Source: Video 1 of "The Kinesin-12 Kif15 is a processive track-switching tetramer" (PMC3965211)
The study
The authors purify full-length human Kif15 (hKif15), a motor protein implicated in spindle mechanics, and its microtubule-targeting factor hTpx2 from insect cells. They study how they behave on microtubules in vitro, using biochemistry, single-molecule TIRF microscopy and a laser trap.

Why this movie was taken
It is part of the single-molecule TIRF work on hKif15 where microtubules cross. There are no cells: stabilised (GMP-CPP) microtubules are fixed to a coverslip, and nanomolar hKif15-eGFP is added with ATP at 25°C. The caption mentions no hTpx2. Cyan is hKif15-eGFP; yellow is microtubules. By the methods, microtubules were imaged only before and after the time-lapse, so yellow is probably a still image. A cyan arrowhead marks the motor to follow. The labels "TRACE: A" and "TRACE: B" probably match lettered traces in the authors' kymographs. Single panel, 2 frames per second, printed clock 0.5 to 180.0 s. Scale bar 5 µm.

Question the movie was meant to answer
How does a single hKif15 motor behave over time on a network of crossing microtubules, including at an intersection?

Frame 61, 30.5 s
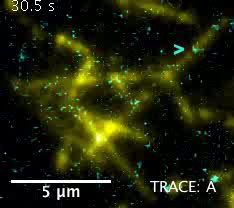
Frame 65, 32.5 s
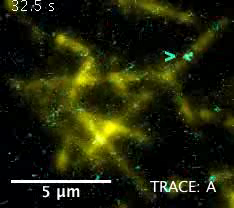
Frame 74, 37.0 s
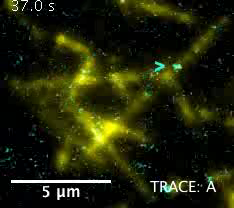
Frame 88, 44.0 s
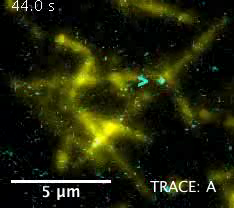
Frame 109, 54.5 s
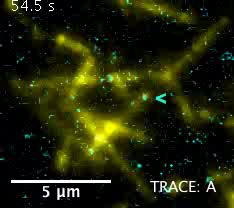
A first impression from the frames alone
A mid-lattice site on the diagonal seems to hold Kif15 repeatedly, and the followed motor slows at the same place. Seen: signal appears at nearly the same spot on the diagonal at about 30-31 s, 92.5 s, 133.5 s, 143-144 s, 154 s and 180 s, some of these faint. The followed motor is at or near this spot during its slow phase at about 56-62 s (roughly 0.1 µm/s). No second bright microtubule visibly crosses here. Inference: a fixed lattice feature, such as a defect, a protofilament-number change, a seam between two microtubules end to end, or a dim crossing filament, may both capture motors and slow walkers. That would make part of the pausing a property of the track and not of the motor's internal gating. Compression and the small number of events weaken this.

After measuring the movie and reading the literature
Dim, flickering Kif15 spot on one microtubule
One fixed point on a microtubule shows a faint, flickering motor signal through most of the movie, but the one motor that crosses it slows no more there than elsewhere, so a special site in the track is not shown.

The first reader proposed that a point on the diagonal microtubule, about 2 µm past the junction, repeatedly captures Kif15 and slows the followed motor. A real, recurring signal is there; the slowing is not special, and repeated capture is undecided. The test that would decide it, raw intensities with a one-GFP calibration, cannot be run on this file.

Seen: after the arrowhead has gone, the point is the sixth-brightest local maximum in the field and agrees between halves of the record. Its bright frames lie within about 65 nm of one point, on the microtubule axis. Five of the six listed times are confirmed. Two control points on the same arm show no such events.

Separate captures are not shown. The authors' kymograph of this microtubule, Figure 3A, has a faint, nearly continuous line here to the end of the record. The decoded movie breaks lines that look unbroken in print into bursts: 27 and 25 runs for two of them. My preferred reading, at about even odds, is one dim, long-lived motor whose brighter moments cross the display threshold. The paper reports residency beyond 180 s and static motors.

Measurements against that reading: the signal flickers more than five of six static controls, and its median is near background. It holds its mean level from 60 to 180 s while three static spots fade, although two others also last. A faint streak may join the line near 120 s. Slow exchange of motors therefore remains possible.

The slowdown is ordinary for this one walker. Its mean is 127 nm/s, against the printed 129. It moves at 82 nm/s at 56-62 s, but 60 nm/s past the junction and 68 nm/s at the cluster. Crossing the site takes 5.5 s per 0.5 µm; about 16% of positions take as long or longer, so it is on the slow side, but typical of this arm. The paper already shows a walker ranging from 200 to 71 nm/s. One walker cannot exclude a small effect.

Video 3 gives the only other test, 0 of 1: its motor pauses about 45 s where no signal is seen before or afterwards, and a static spot that vanished at 130 s was not replaced. These are different microtubules, so this does not settle the site in Video 1.

No cause is established. The microtubule image shows no clear extra intensity. In the nearest defect study, kinesin-1 dissociated more at engineered defects but did not pause more; that is another motor. Since the line is already plotted and the speed needs no track feature, I rate the finding low.

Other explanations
1. A site that exchanges motors without slowing walkers (defect, annealed end, dim crossing filament), about 30%. For: no net decay, burstiness, possible arriving streak, on-axis position. Against: the printed line is nearly continuous; dwell edges are not resolvable; in Video 3 a static position was not re-occupied once dark, 1 of 1. No structural evidence for a defect: averaged yellow is 85 at the site against 86-88 at 5.6-5.8 µm. A dim filament is not excluded.
2. A site that both exchanges motors and slows walkers (first reader), about 7%. Against: speed there is not exceptional and slower stretches lie elsewhere, 1 walker. One walker cannot exclude a small effect.
3. A static motor acting as a roadblock, about 5%. Against: the walker passes with no resolved halt.
4. Fluorophore on glass under the microtubule, bleed-through, hot pixel or codec residue, about 8%. For: 10 of 36 comparable static peaks (contrast above 3) are off microtubules, and the best match to the site's flicker is an off-microtubule spot. Against: peaks are about 7 times denser on microtubule area, the spot is on axis, and the line is in the printed kymograph.

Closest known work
Nearest: PMC3965211 (source, opened): same motor and record; plots the static line and reports pauses, speed changes and static motors; does not attribute them to track sites. What would be left as new is exchange at that point, which is untested.
PMC5347089 (opened): single kinesin-1 at annealed microtubule defects dissociated more but did not pause more. Same question with marked sites; different motor.
PMC6783262 (opened, passages): kinesin-1 pauses at quantum-dot obstacles; different motor and much larger obstacles.
Seven searches returned no Kif15 study mapping repeated binding to a fixed lattice site; not an exhaustive search.

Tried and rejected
Blue channel alone: rejected, it carries a fixed ripple along microtubules, including (145,96), where print shows no clear line.
First automatic walker track locked onto a static line; replaced by a guided track, matching the printed velocity.
Arrow-bearing frames were left out of the occupancy maps because the arrow sweeps beside the diagonal.
Codec: keyframes about every 12 frames, so 12-frame blocks were resampled.
"Steady emitters all flicker like the site" was tested in a check and only partly holds: the site is burstier than 5 of 6 controls. Its probability was lowered from 60% to 50%.
Video 2 was viewed; its static spots lie at the crossing or off the track.

